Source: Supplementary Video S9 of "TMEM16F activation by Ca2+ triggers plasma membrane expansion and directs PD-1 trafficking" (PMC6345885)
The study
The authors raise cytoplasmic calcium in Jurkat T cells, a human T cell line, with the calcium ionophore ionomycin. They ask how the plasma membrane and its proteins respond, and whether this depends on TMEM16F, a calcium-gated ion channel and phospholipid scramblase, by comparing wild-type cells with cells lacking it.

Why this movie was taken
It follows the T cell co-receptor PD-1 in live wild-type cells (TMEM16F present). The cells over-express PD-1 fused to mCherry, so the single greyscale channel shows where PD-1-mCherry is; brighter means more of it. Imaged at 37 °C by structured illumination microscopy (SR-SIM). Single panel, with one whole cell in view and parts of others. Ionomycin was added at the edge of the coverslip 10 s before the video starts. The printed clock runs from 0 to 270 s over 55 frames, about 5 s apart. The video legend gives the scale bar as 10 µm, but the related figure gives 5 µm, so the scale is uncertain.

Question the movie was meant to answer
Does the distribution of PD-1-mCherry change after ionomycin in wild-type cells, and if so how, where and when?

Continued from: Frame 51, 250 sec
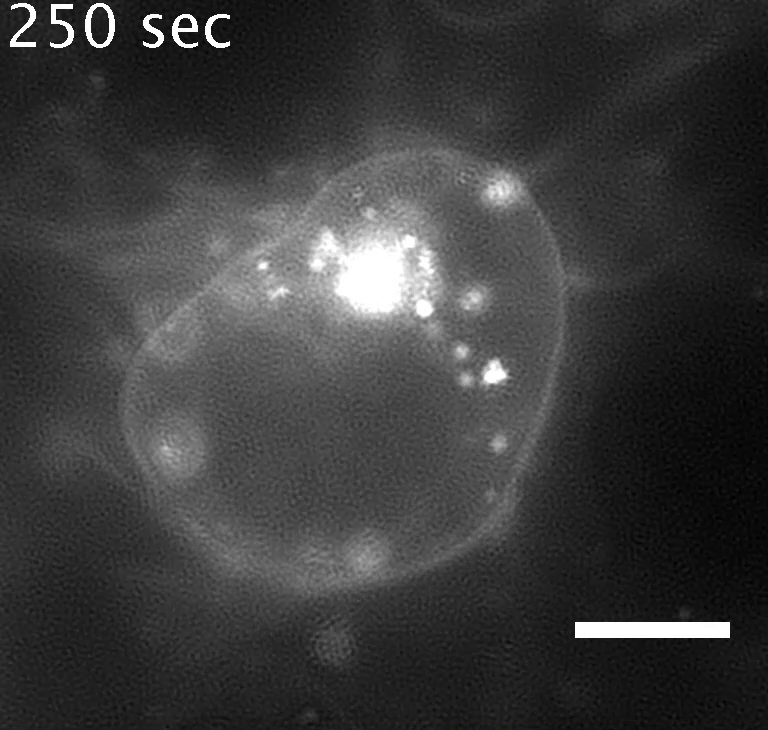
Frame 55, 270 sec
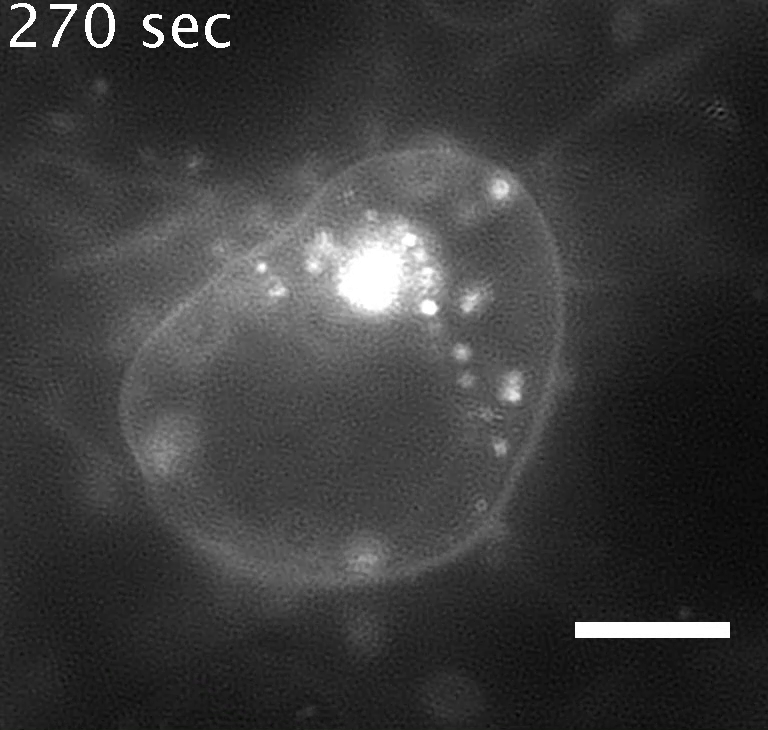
The cell ends the movie with a smooth outline and no new bleb at its edge, surrounded by a fringe of thin PD-1-bearing processes and haze, and it keeps moving PD-1 inside. The bright punctum beside the paired ones shifts outward in small steps from 250 to 270 s, while the pair hardly moves. It stops short of the plasma membrane, so this is probably microtubule-based transport or endosome drift rather than exocytosis. The perinuclear pool persists with little net change, as do the rounded patches beneath the rim.

Outside, a round PD-1-bearing body comes close to the flank by 260 s, moves away by 265 s and lies nearer again, blurred, at 270 s. Such wandering suits a free vesicle or a bleb on a long, unseen tether. The body beneath the cell stays almost in place, so it is more likely anchored, and another hazy body appears below it; their origin remains unproven.

PD-1 still rims the whole cell, but its contrast along the smooth flank is only about half that at the start. Membrane lost in blebs and vesicles could explain much of this, with some bleaching, and bulk internalisation is not evident by 270 s. TMEM16F's role cannot be judged from this cell alone.

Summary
PD-1 sits in the plasma membrane and in endosomes and Golgi-like compartments that exchange vesicles with it. Ionomycin should raise calcium, which can open TMEM16F, drive exocytosis and weaken the membrane's hold on the actin cortex; the movie reports only PD-1-mCherry. At 0 s PD-1 forms a smooth, even rim, plus a perinuclear pool and scattered puncta. Spots at the edge come and go until 40 s. From about 50 s, a minute after ionomycin, the membrane bulges, and by 60–65 s PD-1-lined loops and a sharp cleft appear. Loops become rounded blebs at 70–100 s. At 105–115 s the first flank bleb and the base bleb are lost from the edge, and at 130 s a round PD-1-lined body of the base bleb's size lies free nearby. A second flank bleb shrinks to about half its width by 165–175 s; another appears there at 225 s. The rim dims fastest from 45 to 100 s. Bodies lie outside until the end, some wandering, one almost fixed. By 270 s the outline is smooth, with a dim continuous rim, a fringe of thin processes and bright internal PD-1.

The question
Yes: PD-1's distribution changes. An even rim at 0 s gives way from 50–65 s to PD-1-lined loops and blebs, mostly on one flank and near the base (65, 80, 100, 110 and 225 s), and PD-1-bearing bodies lie outside the cell (130, 155–160, 185–270 s). Along a smooth flank without blebs, rim contrast falls to about half its 40 s level by 115 s and under a third by 270 s. The nuclear region dims by only about a third, and neighbours' rims show no similar loss, so bleaching explains only part. This best fits PD-1 leaving the main surface in blebs and shed vesicles, although no pinching-off is caught. Bulk internalisation is not evident, though patches beneath the rim leave some uptake possible. The paper's companion movie of a cell lacking TMEM16F contrasts: surface folds become PD-1-lined rings inside the cell by 40–60 s, no bodies appear outside, and the rim loses far less contrast. That supports shedding with TMEM16F and uptake without it, but this comparison is one cell of each kind.

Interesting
First, the cell's main profile ends within a few percent of its starting area despite repeated blebbing. Bleb membrane may come from reserves that TMEM16F opens; in other work such reserves expanded the surface by more than half, and fusing recycling endosomes could not supply it (PMC8371123). Later shedding and retraction could balance the area. Confidence is low from one plane; volume imaging with membrane capacitance recording would test it.

Second, blebs on one cell have different fates. The base bleb probably became the free body at 130 s, while a flank bleb shrank over about a minute with a brightening ring, as in retraction. Whether an actin cortex rebuilds inside a bleb may decide between shedding and recovery. Confidence is moderate for the two courses and low for the cause; imaging actin with PD-1 in three dimensions would test it.

Third, rounded patches persist beneath the rim at the shoulder, blebbing flank and nuclear side. They lack the lasting, sharp rings of the companion cell without TMEM16F, so overlying blebs or swollen endosomes are at least as likely as uptake vacuoles. The persistence is clear, the identity uncertain; labelling surface PD-1 beforehand, then quenching or stripping what remains outside, would distinguish them.

